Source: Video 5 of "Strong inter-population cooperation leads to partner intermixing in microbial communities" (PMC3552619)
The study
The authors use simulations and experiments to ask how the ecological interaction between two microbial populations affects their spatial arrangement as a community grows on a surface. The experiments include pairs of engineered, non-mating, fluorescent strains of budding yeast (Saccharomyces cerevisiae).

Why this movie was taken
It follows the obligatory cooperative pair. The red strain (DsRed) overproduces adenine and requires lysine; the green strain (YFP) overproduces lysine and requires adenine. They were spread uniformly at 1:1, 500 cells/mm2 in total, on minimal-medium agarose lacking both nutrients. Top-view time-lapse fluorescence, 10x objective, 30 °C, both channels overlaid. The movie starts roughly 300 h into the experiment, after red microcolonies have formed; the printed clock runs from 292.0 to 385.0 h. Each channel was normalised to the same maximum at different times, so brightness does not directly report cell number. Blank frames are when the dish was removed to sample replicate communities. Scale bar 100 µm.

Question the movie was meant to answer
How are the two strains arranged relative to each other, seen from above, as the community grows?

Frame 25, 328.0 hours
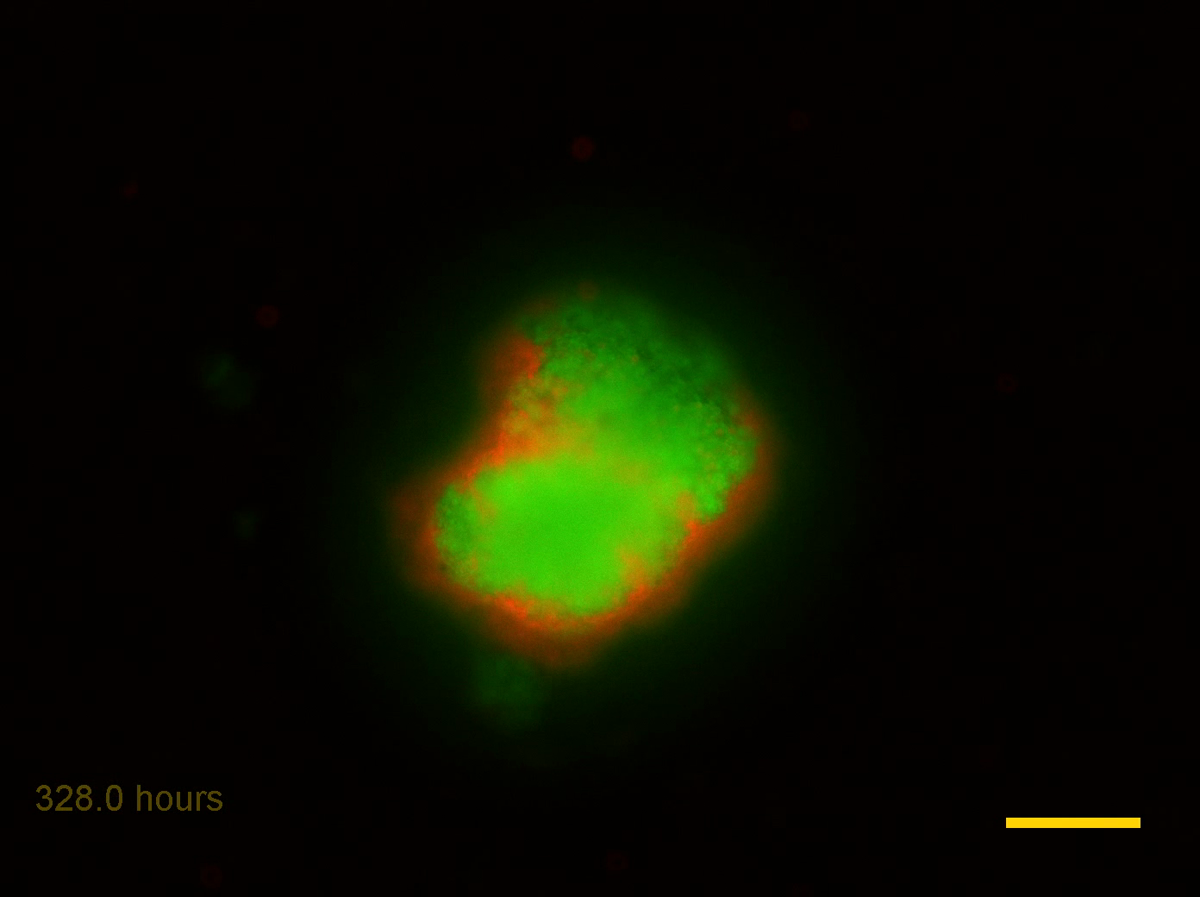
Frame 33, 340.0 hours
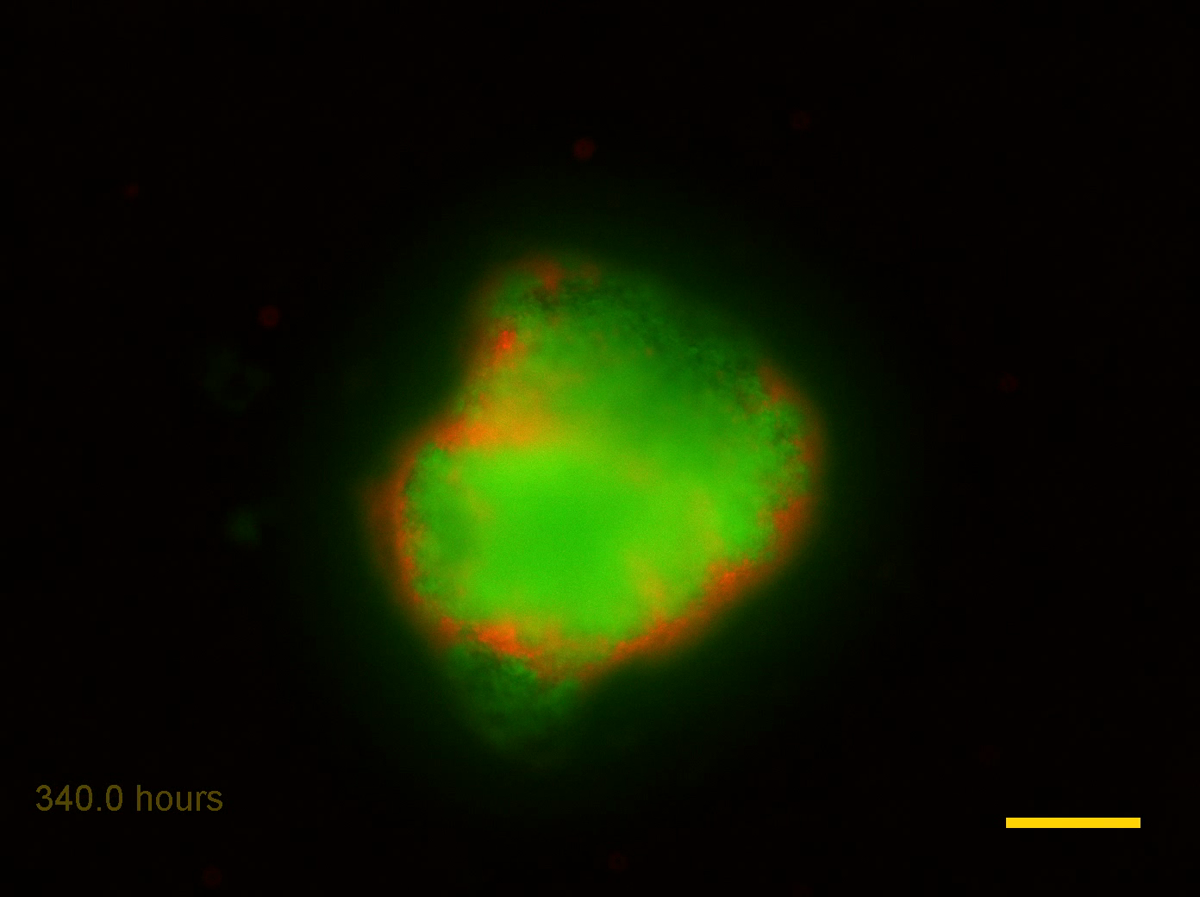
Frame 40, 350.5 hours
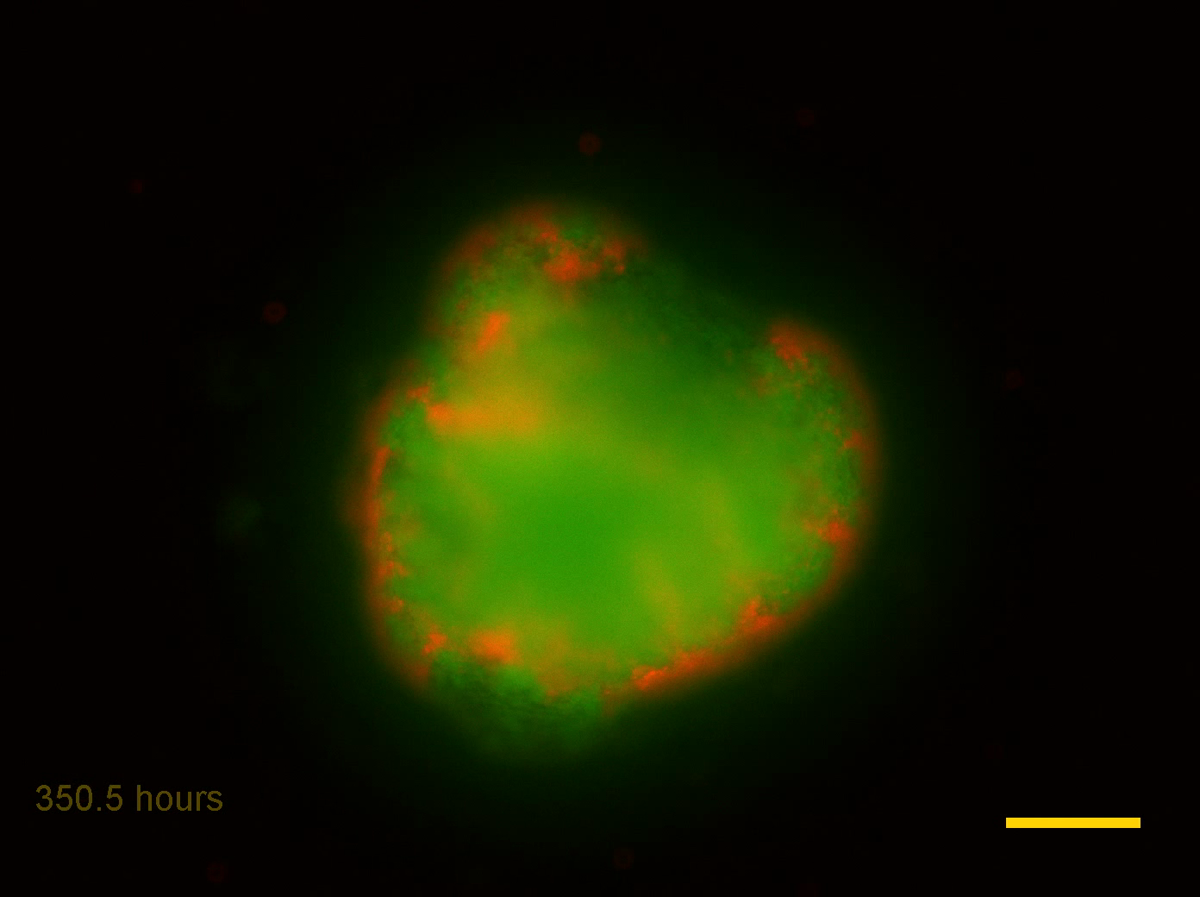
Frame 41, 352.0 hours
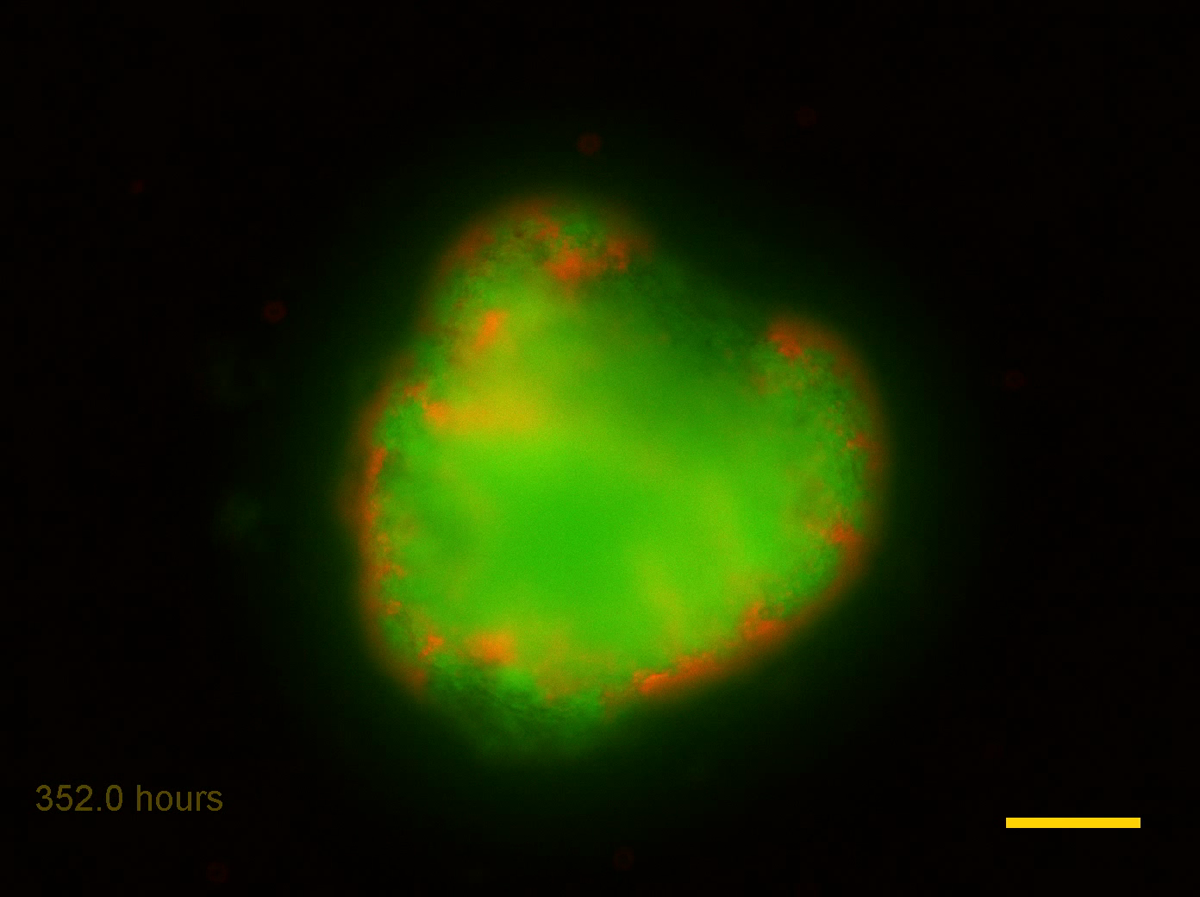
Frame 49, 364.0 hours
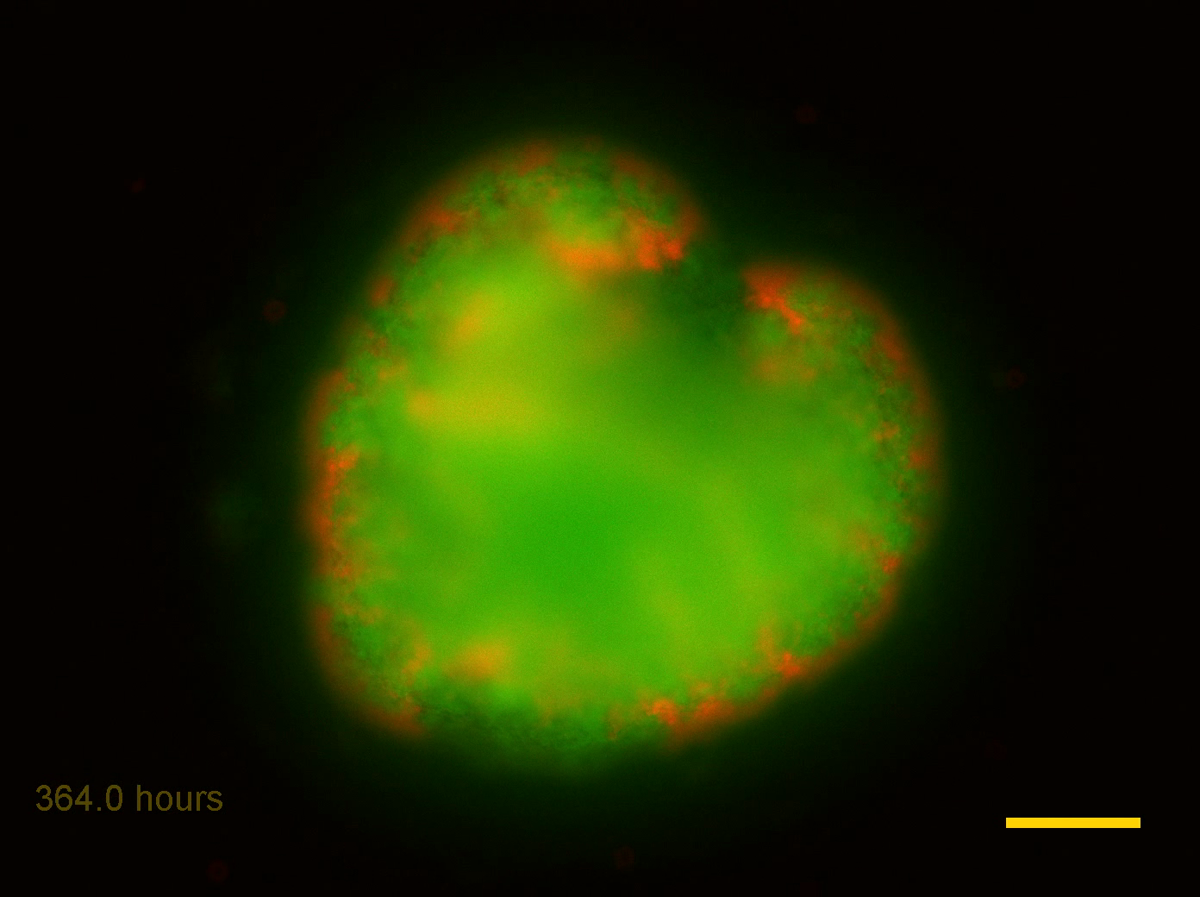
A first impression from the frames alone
A partner-poor margin stalls, and mixed lobes fold around it to trap a seam. Frames: from about 328 h the edge with little visible DsRed lags. It becomes a notch by 350.5 h, and its mouth narrows from about 115 to 50 µm by 364 h as the DsRed-bearing lobes converge. After the gap (377.5 h) the mouth is closed and a dim seam remains, fading by 385 h. The notch closes from its sides, not from its floor. Established: YFP cells need adenine. Inference: obligate exchange makes local front speed depend on local partner ratio, so a chance lack of one partner produces a fold. Cooperation would then shape the colony outline as well as the mixing. The enclosed groove could also lastingly alter local nutrient supply.

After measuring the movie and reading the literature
Yeast edge lacking its partner lags, gets enclosed
In one colony of two yeasts that must feed each other, both stretches of edge that held almost only one yeast crept outward at roughly a third to a half of the speed of the mixed edge, and at one of them the neighbouring mixed edge grew round from both sides and closed over it.

Neither yeast in this community can grow alone: green (YFP) needs adenine from red (DsRed), and red needs lysine from green. The first reader saw a stretch of edge with little red lag, become a notch, and be closed by mixed lobes from the sides. The pixels confirm this for one colony. Between 328 and 358 h the green-only upper edge advanced about 1.0 µm/h and a mixed flank about 3.5. The mouth narrowed from 113 µm at 352 h to 42 µm at 364 h and about 10 µm by 370-371.5 h. "Stalls" is too strong: the edge slows. The seam is a 4-8% dip in green, and a top view cannot show whether a groove survives.

I then looked for every red-poor stretch, without choosing places and after correcting drift. There are two, and both are slow in all 14 sector-intervals before the 373 h gap, at two thresholds. The second, at the bottom, came from a green microcolony that was absorbed. It started as a bulge and ended as a dent, so slowness does not require a recess. Conversely the left waist was a recess bearing red cells, and it later filled at 2.5-4.6 µm/h.

Several results go against the first reader's wider claim. Speed does not track partner ratio smoothly: without the two sectors the correlation is absent or negative. Very red stretches are also slower than mixed edge in 18 of 23 run-intervals, usually mildly. After the gap the slowing is not confirmed, though drift is poorly known there. Recesses also occur at a red-rich and at a mixed margin. So what is seen is that two edges nearly devoid of red were slow for about two days, and one was enclosed. That hunger for adenine caused it is the likeliest inference, not a test; a weak green clone or two bad agarose patches are not excluded.

The paper shows the same colony in Figure 2C without marking the notch, and states that cells near a partner border grow faster, for vertical piling. Figure 3 measures mixing in edge sections, not outline. The nearest other paper, on cheaters in the same yeast system, leaves partner-poor cells at the edge of tall cooperating pods. What remains new is a time-resolved sideways example, which follows from known principles. Replicate colonies and an adenine-supplemented dish would decide it.

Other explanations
1. Weak, aged or starved YFP clone, with few DsRed cells there as a by-product: about 0.12. For: one movie gives only correlation. Against: two separately placed YFP clumps behave alike; whether they descend from different cells is inferred from position.
2. Shading or crowding in a recess: about 0.1 as main cause, more as a later contributor. For: the notch floor lies between growing lobes. Against: upper edge slow while straight, lower edge slow from a bulge, waist fills; removing curvature changes the rank correlation little.
3. Dry or uneven agarose: about 0.07. For: invisible in fluorescence. Against: must coincide with both DsRed-poor sectors, and the ground before the upper one was covered by the lobes by frames 54-58.
4. Edge-finding error from YFP halo or thin dim edge: about 0.06. For: the gradient edge fails on the 60° ray. Against: two thresholds agree before the gap, and lobes and cleft are directly visible.
5. Dish drift: rejected before the gap (at most 5 px per interval); unresolved in frames 59-63.
6. Seam is only blur or a surface crease: about 0.5, open.

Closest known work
Nearest: PMC3823188 (Momeni 2013; opened by search words). Same yeast system plus a cheater: cooperating pairs form tall intermixed pods while cheaters are left at the periphery and grow poorly. Same: growth depends on being next to a partner. Left as new here: a time-resolved lateral case, where a partner-poor margin of a cooperating strain is outgrown and enclosed.
PMC3552619 (source; opened): same colony and local-benefit principle; margin not analysed in the parts read.
PMC4573487 (opened): simulations in which beneficial interactions give a smooth front and harmful ones a rough front; here a mutualist colony is transiently notched. Its well-mixed starts differ from this sparse one, so this is no contradiction.
PMC5584972 (opened): E. coli auxotroph mutualists, thin patches and a front-speed theory that needs both partners; no local margin speed in the passages read.
PMC6513619 (opened): local pinning of fronts by rough agar; similar shape, different cause.
From memory, not found by search and not opened: dented fronts made by slow expanders (searched); leucine/tryptophan yeast mutualist expansions (searched).

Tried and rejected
Graded speed against DsRed fraction: rho -0.77 to 0.46 across intervals, mostly not significant against circular shifts; -0.54 to 0.04 with both sectors removed. Curvature as driver: not supported. Gradient-based edge: unstable on the 60° ray. Speeds across the 373-376 h gap: discarded, dish moved. Frames 59-63: drift correction unreliable, and slowing not confirmed there, so the uncorrected 0.9 against 2.6 µm/h of a check is not relied on. Lobe speed over the ground in front of the notch (top sector, 3.2-4.5 µm/h) is not used as a front speed, because it includes the closing of the mouth. Videos 2-4: no isolated colony margin to compare.

